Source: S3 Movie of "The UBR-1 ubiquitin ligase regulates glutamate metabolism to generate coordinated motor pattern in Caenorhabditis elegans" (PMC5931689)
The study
The authors use mutants of C. elegans to ask what UBR-1, an E3 ubiquitin ligase, does in locomotion, especially backward movement (reversals), and which genes interact with it.

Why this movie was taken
Earlier work linked UBR-1 to the degradation of LIN-28, a regulator of seam cell patterning, so the authors looked at reversals when LIN-28 function is lost. Two parts are shown one after the other: Part 1, a lin-28(n719) loss-of-function young adult; Part 2, a ubr-1(hp684) lin-28(n719) double loss-of-function young adult. Greyscale images of a whole worm, with no fluorescent marker. The paper's behaviour recordings are of single animals on thinly seeded agar plates, followed with a motorized stage, at 10 frames per second; it is not stated that this clip plays at that rate. Many frames in the file are repeats. The first and last frames carry no clock, scale bar or part label, so the point where Part 2 begins must be judged from the images.

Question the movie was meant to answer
How does the body move and bend during reversals in each of the two genotypes, and do they differ?

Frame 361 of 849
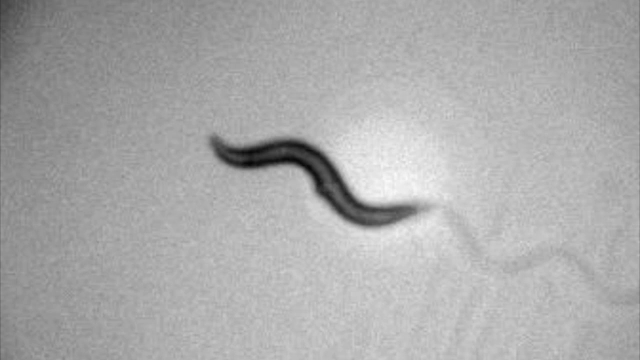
A *C. elegans* adult crawls by passing bends along its body: motor neurons contract body-wall muscle on one side while the opposite side relaxes, and the pressurised, cuticle-covered body pushes against the agar. From other work, B-type motor neurons drive forward waves from head to tail, while A-type motor neurons, recruited by premotor interneurons such as AVA, drive reversals with waves from tail to head (PMC5780044). UBR-1 is an E3 ubiquitin ligase that affects reversals. Because it was linked to degradation of LIN-28, the experiment asks how animals bend while backing up without LIN-28, and without both proteins. A stiff reversal would show as shallow bends that propagate poorly. The *lin-28* animal of Part 1, just shown, did the opposite: as it backed up, its tail threw deep bends that ran quickly toward the head.

The movie cuts here to a new animal, so this is probably the start of Part 2, the *ubr-1 lin-28* double mutant. It holds a smooth S, with dorsal and ventral muscles contracting alternately along its length, so it can bend in this posture. The finely tapered end is probably the tail, and a sinuous track leads away from it, suggesting that the worm has recently crawled forward, head leading. A single frame cannot show its present direction. The small bump just behind mid-body is probably the vulva, marking the ventral side; loss of *lin-28* makes vulval fates appear too early (PMC13286352).

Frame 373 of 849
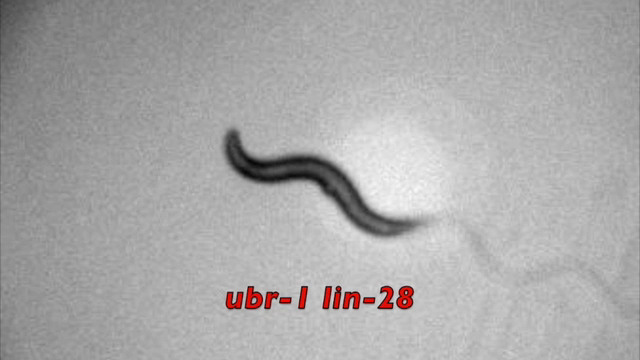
The double mutant is crawling forward: the label now confirms that this animal is *ubr-1 lin-28*. Measured against the track, its body bends stay nearly fixed on the agar while the mid-body bump and tail advance along them by about 5–6% of body length. In the worm's own frame, each bend therefore passes toward the tail, the head-to-tail wave expected when B-type motor neurons dominate, although no neuronal activity is recorded here.

The head meanwhile curls progressively away from the side bearing the bump. If that bump is the vulva, dorsal head and neck muscles are probably contracting while ventral ones relax, starting the next bend for the body to follow. The animal can thus generate and propagate bends going forward without either protein. It has not yet reversed, so this gives a forward baseline but says nothing about its backward bending.

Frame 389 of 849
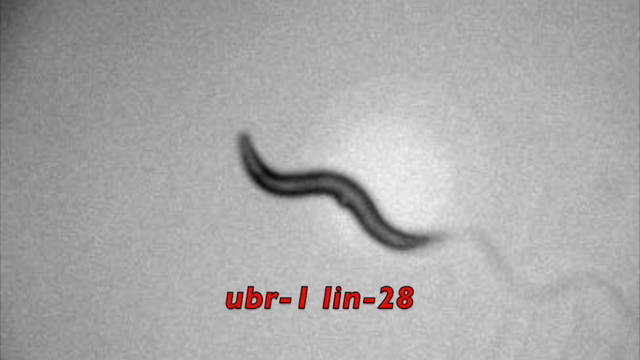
The double mutant slows to a creep, and it is mainly its head and neck that change shape. The whole worm appears to shift tailward, but the track shifts with it, so this is movement of the view rather than a reversal. Against the track, the tail and the putative vulva still advance by about 3% of body length, most of it late.

The head first uncurls toward the side with the putative vulva, then its tip swings partly back. Part of that uncurling is a wave: the presumed dorsal bend leaves the head and settles in the neck, and the tail bend slips a little closer to the tail tip, as in forward crawling under B-type motor neurons. The mid-body bend, in contrast, keeps nearly the same depth and position relative to the bump. The late swing of the tip suggests that head muscles are also switching sides on their own, consistent with partly separate head motor circuits known from other work.

This may be a slow phase of forward crawling or a pause before a change of direction; the frames cannot distinguish them. Backward bending remains untested.

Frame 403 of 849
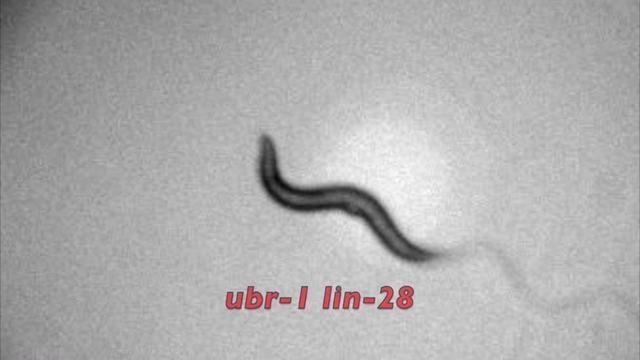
The double mutant is still crawling forward slowly, so the slowing has not led into a reversal. The view shifts again, but relative to the track the tail and the putative vulva advance by only about 3–4% of body length. The mid-body bend stays almost fixed on the agar while the bump moves closer to its crest, and the dorsal bend near the tail slips nearer the tail tip without losing depth. Bends are therefore still passing backward along the body, as expected if B-type motor neurons are driving the trunk.

The head and neck bend further away from the bump side, probably through renewed dorsal contraction, deepening the anterior bend that the trunk is moving into. By the end, the nose tip may be turning back ventrally, which could be foraging or the start of the next bend. The forward wave remains coordinated; backward bending is still untested.

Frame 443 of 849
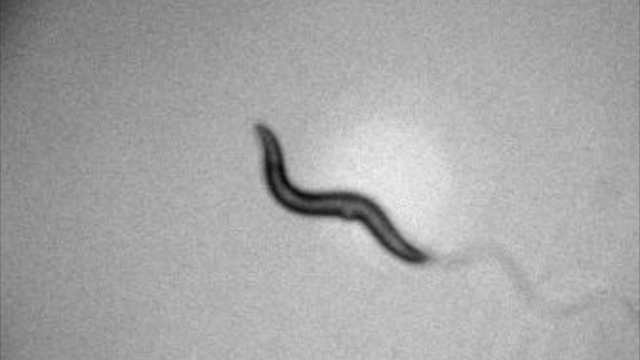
The double mutant is starting a new head bend toward the side bearing the putative vulva while its trunk creeps forward. For most of the interval the head keeps its dorsal set and only its tip wavers. Late on, the nose and then the rest of the head swing across to the presumed ventral side. Ventral head muscles are probably now contracting as dorsal ones relax, so the earlier hint of a ventral turn does develop into a true change of side, although whether the body will follow it is not yet shown. Behind the head, the neck keeps its dorsal bend, so the two regions now curve in opposite directions.

Relative to the track, the tail and the bump advance by about 4–7% of body length over this longer interval. The old dorsal bend reaches the last tenth of the body, where the tail tip stays hooked rather than straight. The on-screen HEAD label lies on the side of the leading end, supporting the earlier head–tail assignment. The animal has still not reversed.

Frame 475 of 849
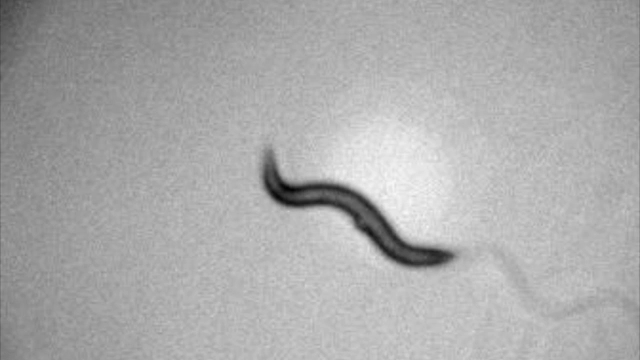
The double mutant has now begun to reverse, giving the first view of backward bending in this genotype. The track stays almost still while the tail closes on it and the putative vulva and head retreat in the same direction, by roughly a tenth of body length. Backing starts slowly and then speeds up. The command circuit has probably switched from B-type to A-type motor neurons through AVA, though no neuronal activity is recorded.

The bends turn round with it. The dorsal bend that had been running off the tail travels back up the body instead, to about three quarters of the way along, as the tail pushes out behind it. The mid-body bend, slightly behind the vulva at first, ends up on its head side, and the neck bend moves into the head and sharpens. Bends are thus passing from tail to head, as expected for a reversal. The ventral head bend did not spread into the trunk; it straightened as the dorsal bend arrived.

The body still bends, so it is not rigid, but the rear bend is modest. The *lin-28* animal shown earlier opened its reversal with a tail bend well over half again as sharp, a first hint of a difference, from one animal each.

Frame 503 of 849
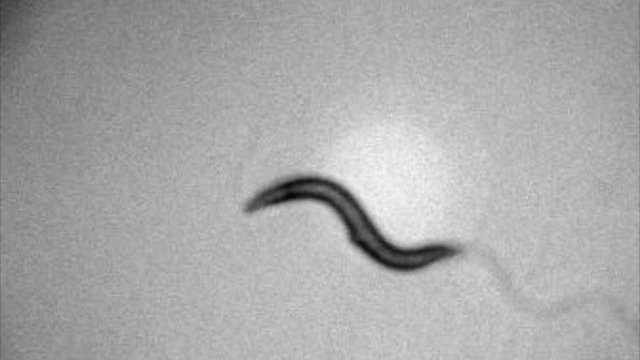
The double mutant backs up further and then stalls. Measured against the track, its tail and putative vulva retreat by about another 6–9% of body length, nearly all in the first two thirds of the interval. The presumed dorsal bend behind the vulva deepens and shifts slightly headward along the body, while the ventral bend ahead of it moves into the neck, nearly fixed on the agar as the body slides through. Behind them the tail tip begins a small ventral turn. Bends are thus still travelling from tail to head, as expected if A-type motor neurons are driving the trunk.

The head swings steadily from its dorsal curl, through straight, to a ventral bend. This swing far exceeds the distance backed, so head muscles are probably switching sides actively, with ventral contraction replacing dorsal. It could be the backward wave arriving, or preparation for a turn or renewed forward crawling.

The trunk's curves have deepened, so this reversal is not uniformly stiff, though its bends move slowly. In the *lin-28* animal the bends ran headward much faster and the new tail bend was sharper.

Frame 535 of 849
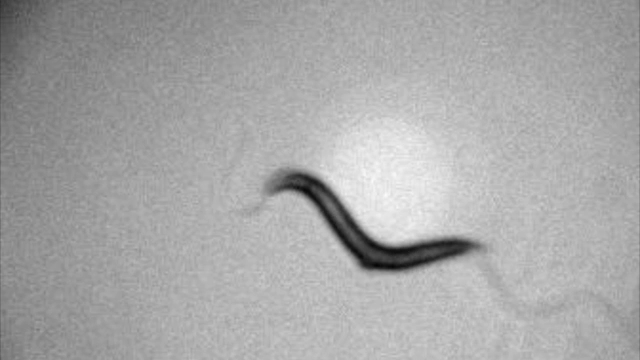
The double mutant resumes its reversal after a brief hold, so the stall was a pause within backing rather than a switch to forward crawling. Measured against the track, its tail and putative vulva retreat by a further tenth or so of body length, slowly at first and then faster, and the withdrawing head leaves fresh track in front of it. A-type motor neurons are probably still driving the trunk.

The presumed dorsal bend, previously behind the vulva, now reaches it, and the ventral neck bend has moved into the head. Both have travelled headward along the body, supporting the earlier idea that the ventral head swing was the backward wave arriving.

The trunk between these bends straightens, however, and so does the region behind the vulva; only the tail tip keeps a slight ventral bend. The tail is probably generating the next bend weakly or late. Normal wave phase could also explain this, but the *lin-28* animal followed its first deep tail bend with another nearly as deep, which favours a partly stiff reversal here.

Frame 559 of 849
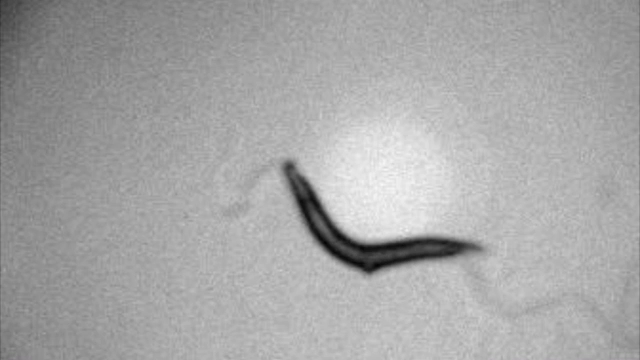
The double mutant keeps backing up, and the presumed dorsal bend now passes ahead of the putative vulva. Against the track, the tail and vulva retreat by about another 7% of body length, with almost no retreat by the end. The ventral head bend unrolls steadily and disappears at the nose, and the head tilts dorsally as this next bend spreads into the neck. This completes a tail-to-head sequence and further supports reading the ventral head swing as the backward wave arriving. A-type motor neurons are probably still driving it.

Behind the vulva the body stays almost straight. The ventral bend begun at the tail moves headward but remains very shallow, and the tail comes away from its old curved track rather than bending into it. With one dorsal bend left and a weak successor, wave phase alone becomes a less convincing explanation; posterior muscles are probably not alternating strongly, giving a partly stiff reversal. The *lin-28* animal never straightened behind mid-body like this once its reversal was under way, though one animal of each genotype is thin evidence.

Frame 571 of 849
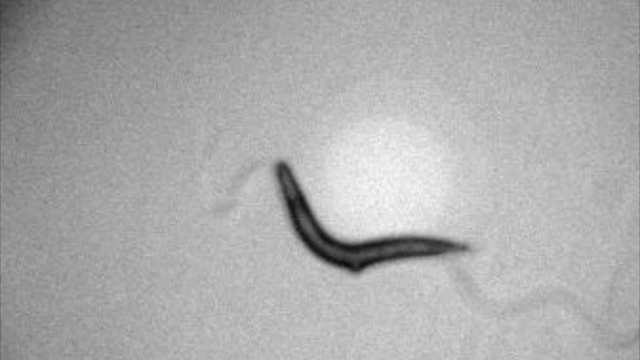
The double mutant has almost stopped backing. The putative vulva and tail shift together with the track, so most of the apparent movement is the view, and any real displacement is within about 2% of body length. Even so, the body is not frozen. The presumed dorsal bend ahead of the vulva becomes slightly tighter and the head tilts further dorsally, coming a little away from the track it left. Dorsal head and neck muscles are probably still contracting as the last bend moves headward, although an actively generated head bend would look similar.

Behind the vulva, the shallow ventral arc becomes only slightly more distinct, and the tail does not begin a strong opposite bend. With little new posterior bending to push against the agar, backward thrust probably fails, which supports a partly stiff reversal. The animal might instead be pausing before switching to forward crawling; the previous stall ended in renewed backing, so this one cannot yet be called the end of the reversal.

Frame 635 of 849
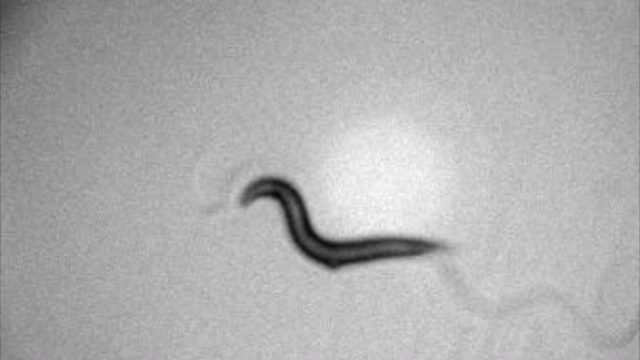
The double mutant ends its reversal and switches to forward crawling. At first the putative vulva hardly moves against the track, perhaps still backing slightly, while the dorsal bend ahead of it tightens. The head then swings sharply to the ventral side, the largest and fastest change here, and the animal advances by roughly 8% of body length. The ventral bend spreads into the neck, and the dorsal bend moves back along the body toward the vulva, so bends now pass from head to tail. Ventral head muscles are probably starting the new wave, with control returning from A-type to B-type motor neurons as AVA drive falls.

The last stall was therefore a prelude to the switch, which weakens my suggestion that backward thrust failed for lack of posterior bending. The reversal covered only somewhat more than a third of a body length. Behind the vulva the body stays nearly straight, possibly because the new forward wave has not reached it.

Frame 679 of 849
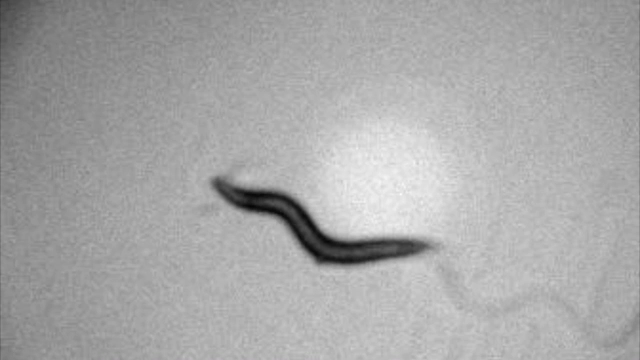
The double mutant continues crawling forward, which confirms that its reversal has ended. Against the track, the tail and putative vulva advance by only about 4% of body length. The dorsal bend slips from the vulva to just behind it, while the ventral head bend moves into the neck and anterior trunk, so both travel from head to tail, as expected if B-type motor neurons are driving the trunk.

The head flexes slightly further ventrally at first, then extends and turns its nose dorsally before that last turn partly relaxes. Dorsal head muscles are probably taking over to start the next bend, although the tip movement could be foraging.

The ventral bend becomes much shallower as it moves back, and the region behind the vulva remains nearly straight. Weak posterior bending is therefore not confined to reversal here, so straightness alone is poor evidence for a specifically backward defect; the forward wave may still be re-establishing itself.

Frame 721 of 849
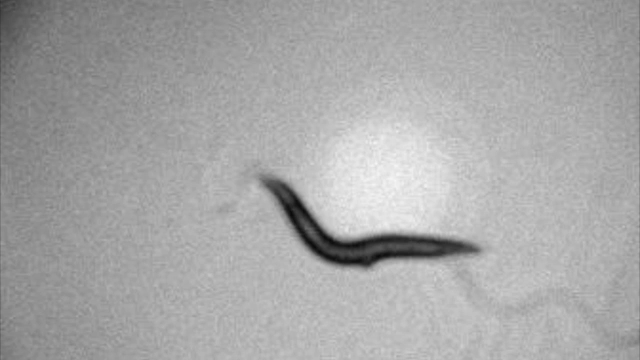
The double mutant abandons its brief forward run and starts a second reversal. For the first half it scarcely moves along its track; then the tail, putative vulva and head all withdraw tailward by about a tenth of body length, fastest at the end. Control has probably passed back from B-type to A-type motor neurons.

The bends change direction accordingly. The presumed dorsal bend, at or just behind the vulva at first, ends up ahead of it, while the ventral bend runs from the anterior trunk into the head, sharpens there and unrolls at the nose. The dorsal nose turn straightened before spreading, so it was foraging or an aborted forward bend.

Behind the vulva, a shallow ventral arc appears, but the tail stays almost straight, much as in the first reversal. Weak posterior bending therefore recurs during backing, which fits partial stiffness. Because the body entered this reversal already straight there, the defect still cannot be called specifically backward.

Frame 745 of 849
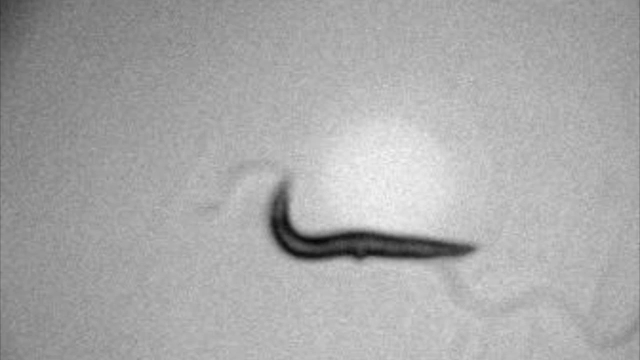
The double mutant keeps backing up, but slowly: against the track, its tail and putative vulva retreat by only about 3–4% of body length. The presumed dorsal bend travels further, from just ahead of the vulva into the neck, where it tightens into a hook as the last of the ventral curl leaves the nose. A-type motor neurons are probably still driving a tail-to-head wave. The dorsal bend moves headward even relative to the agar, so wave movement is converted poorly into backward travel. Dorsal head and neck muscles may also be adding to the hook through active contraction.

The shallow ventral arc moves from behind the vulva to its level, so a second bend does propagate, but it flattens further on the way, and the whole rear half ends almost straight with no clear new dorsal bend at the tail. Propagation therefore persists while posterior bend amplitude is low, as late in the first reversal. This repeat strengthens the case for partial stiffness during backing, though not for a specifically backward defect.

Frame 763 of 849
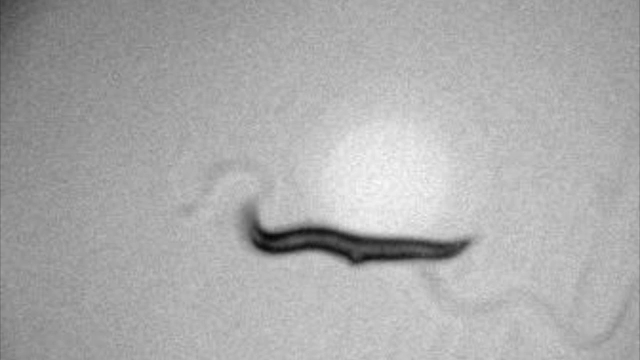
The double mutant continues its second reversal, now with bends alternating along more of its body. Against the track, its tail and putative vulva retreat by about another 6% of body length. The dorsal hook stays nearly fixed on the agar while the neck and head are drawn back through it, so it now lies nearer the nose. This passive sliding makes extra active head contraction less necessary as an explanation. The blurred nose leaves its exact posture uncertain.

The ventral arc passes from the level of the vulva to well ahead of it and deepens modestly. Behind it, a shallow dorsal curve appears around the vulva, and the tail tip turns dorsally. Posterior muscles are therefore still alternating sides, probably under A-type motor neuron drive, which qualifies my earlier remark that no new dorsal bend was forming. The rear curves remain small, so low amplitude, rather than failed propagation, best describes the partial stiffness.

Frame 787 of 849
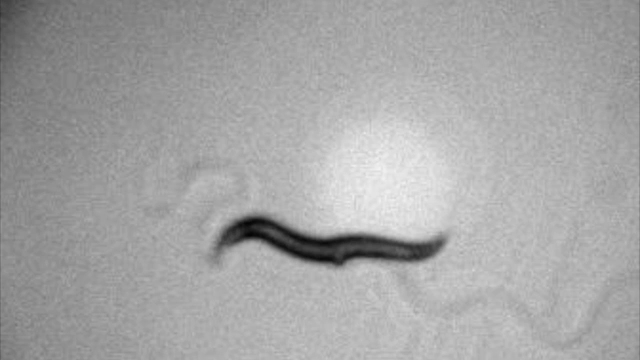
The double mutant keeps sending bends from tail to head while hardly moving backward: against the track, its putative vulva retreats by only about 2–3% of body length. The dorsal head hook unrolls first. The ventral bend then runs through the neck, deepens and curls the head ventrally. Behind it, the shallow dorsal curve comes to lie just ahead of the vulva, a new ventral arc appears behind the vulva, and the tail curls further dorsally. A-type motor neurons are probably still driving alternating muscle contraction, with the ventral head bend mainly the arriving wave.

The ventral crest travels headward even on the agar, so again the wave slips instead of pushing the body back. The rear bends, though clearer than before, remain small, probably limiting thrust. Bends therefore propagate during this reversal, but with low posterior amplitude. The previous reversal also ended with a ventral head swing, so a switch to forward crawling may be near.

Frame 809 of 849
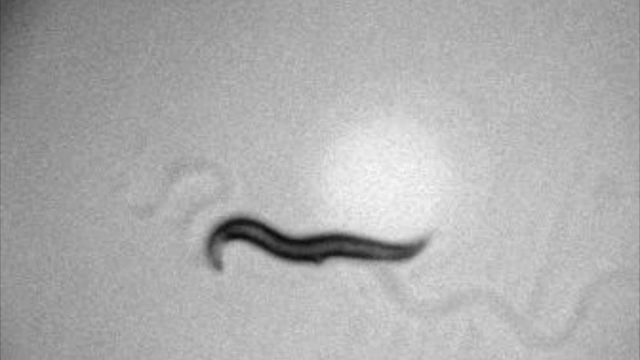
The double mutant's second reversal has stopped, and the animal may already be creeping headward. The putative vulva and tail shift together with the track, so most of the apparent movement is the view, but against the track the body gains about 2–3% of its length in the forward direction. Behind the neck, the trunk nearly holds its posture: the shallow dorsal curve ahead of the vulva, the ventral arc behind it and the dorsal tail curl barely move along the body, although the ventral arc flattens a little. No further headward wave is evident, so A-type drive to the trunk has probably weakened.

The head stays active and curls further to the ventral side into a hook, with the main bend almost fixed on the agar. Because the trunk is no longer being drawn back, ventral head muscles are probably contracting actively, which makes the arriving wave a less complete explanation than before. This resembles the ventral head swing that ended the first reversal, but sustained forward crawling has not yet appeared, and this could still be a pause within backing.

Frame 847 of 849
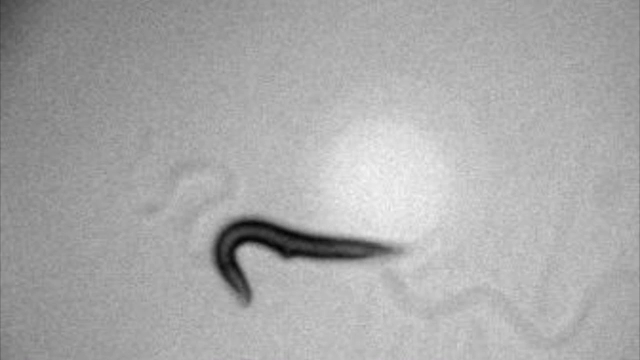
The double mutant ends its second reversal and crawls forward into a deep ventral turn, so the last stall was a prelude to the switch, as in the first reversal. Against the track, the putative vulva advances by a little over a tenth of body length, followed by the tail. The ventral bend stays almost fixed on the agar while more of the neck and anterior trunk moves into it, so in the body's frame it passes toward the tail. Control has probably returned from A-type to B-type motor neurons.

The head first curls further ventrally, then extends, probably as ventral contraction eases and dorsal muscles begin the next bend. In other work, touch-evoked reversals often end in ventral turns that reorient the worm (PMC3614513).

The shallow dorsal bend near the vulva and the tail curl flatten, leaving the rear nearly straight. Low posterior amplitude thus recurs in both directions, so this animal shows partial stiffness but not a purely backward defect. The *lin-28* animal, by contrast, kept a deep rear bend as it went forward again after its reversal.

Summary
A worm crawls by alternating dorsal and ventral muscle contraction along its body. From other work, B-type motor neurons drive head-to-tail waves forward and A-type motor neurons drive tail-to-head waves in reversals (PMC5780044). No neuronal activity was recorded here. Part 1 (frames 1–359) shows *lin-28*; my notes follow the *ubr-1 lin-28* double mutant from 361.

The *lin-28* animal crawled slowly with a fairly straight rear, then reversed (about 151–215): its tail threw deep alternating bends that ran quickly headward. It held that posture, then moved forward.

The double mutant crawled slowly forward with clear bends (361–443), then backed from about 457. With pauses, this reversal covered somewhat more than a third of a body length. Bends travelled headward, but the rear became nearly straight by 559–571. A ventral head swing came with a switch to forward crawling by 635. After a short forward run with a straight rear (679), a second reversal began near 700 and covered about a quarter of a body length, with shallow rear bends (745–787). It stopped by 809, then moved forward into a deep ventral turn by 847.

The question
The two animals differ. Both pass bends from tail to head. In *lin-28* the rear bends were deep during backing (typical peak curvature in the rear 7.5, in units of one over body length). In the double mutant they were shallower (4.3 in the first reversal, 2.6 in the second), and bends ran headward at about a third to 60% of the *lin-28* speed. So *lin-28* alone reverses flexibly, while the double mutant is partly stiff, most plainly behind the vulva at 571 and 745. A *ubr-1* single mutant in a companion movie shows a similar loss of rear bending while backing. This fits the published conclusion that losing LIN-28 neither reproduces nor relieves the *ubr-1* defect (PMC11961118). It is one animal per genotype, the double mutant's trunk did deepen its bends at 503, and its rear stayed straight in later forward runs.

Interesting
1. The double mutant's rear bends well before the first reversal (361, 443), then stays nearly straight even going forward (679, 847). *lin-28* kept its rear bends after reversing, and *ubr-1* mutants are reported to crawl forward without obvious defects (PMC12324394). Stiffness might therefore outlast backing, perhaps through lingering motor neuron or muscle co-activation; short forward runs could also explain it. Confidence is low to moderate. Curvature maps aligned to reversal onset, with posterior calcium imaging, in many animals of each single and double mutant would test this.

2. Bends sometimes travel headward on the agar while the double mutant hardly retreats (745, 787). Shallow posterior bends may give too little thrust. Confidence is moderate for the slip and low for its cause. Comparing wave speed with body speed, on agar of different stiffness, would help.

3. Ventral head swings accompany both returns to forward crawling (about 605; 809–847), and the head keeps curling while the trunk holds its posture. Head circuits may act partly independently and help start the switch. Confidence is low with two events. Imaging head motor neurons together with AVA, or silencing them during reversals, would test it.

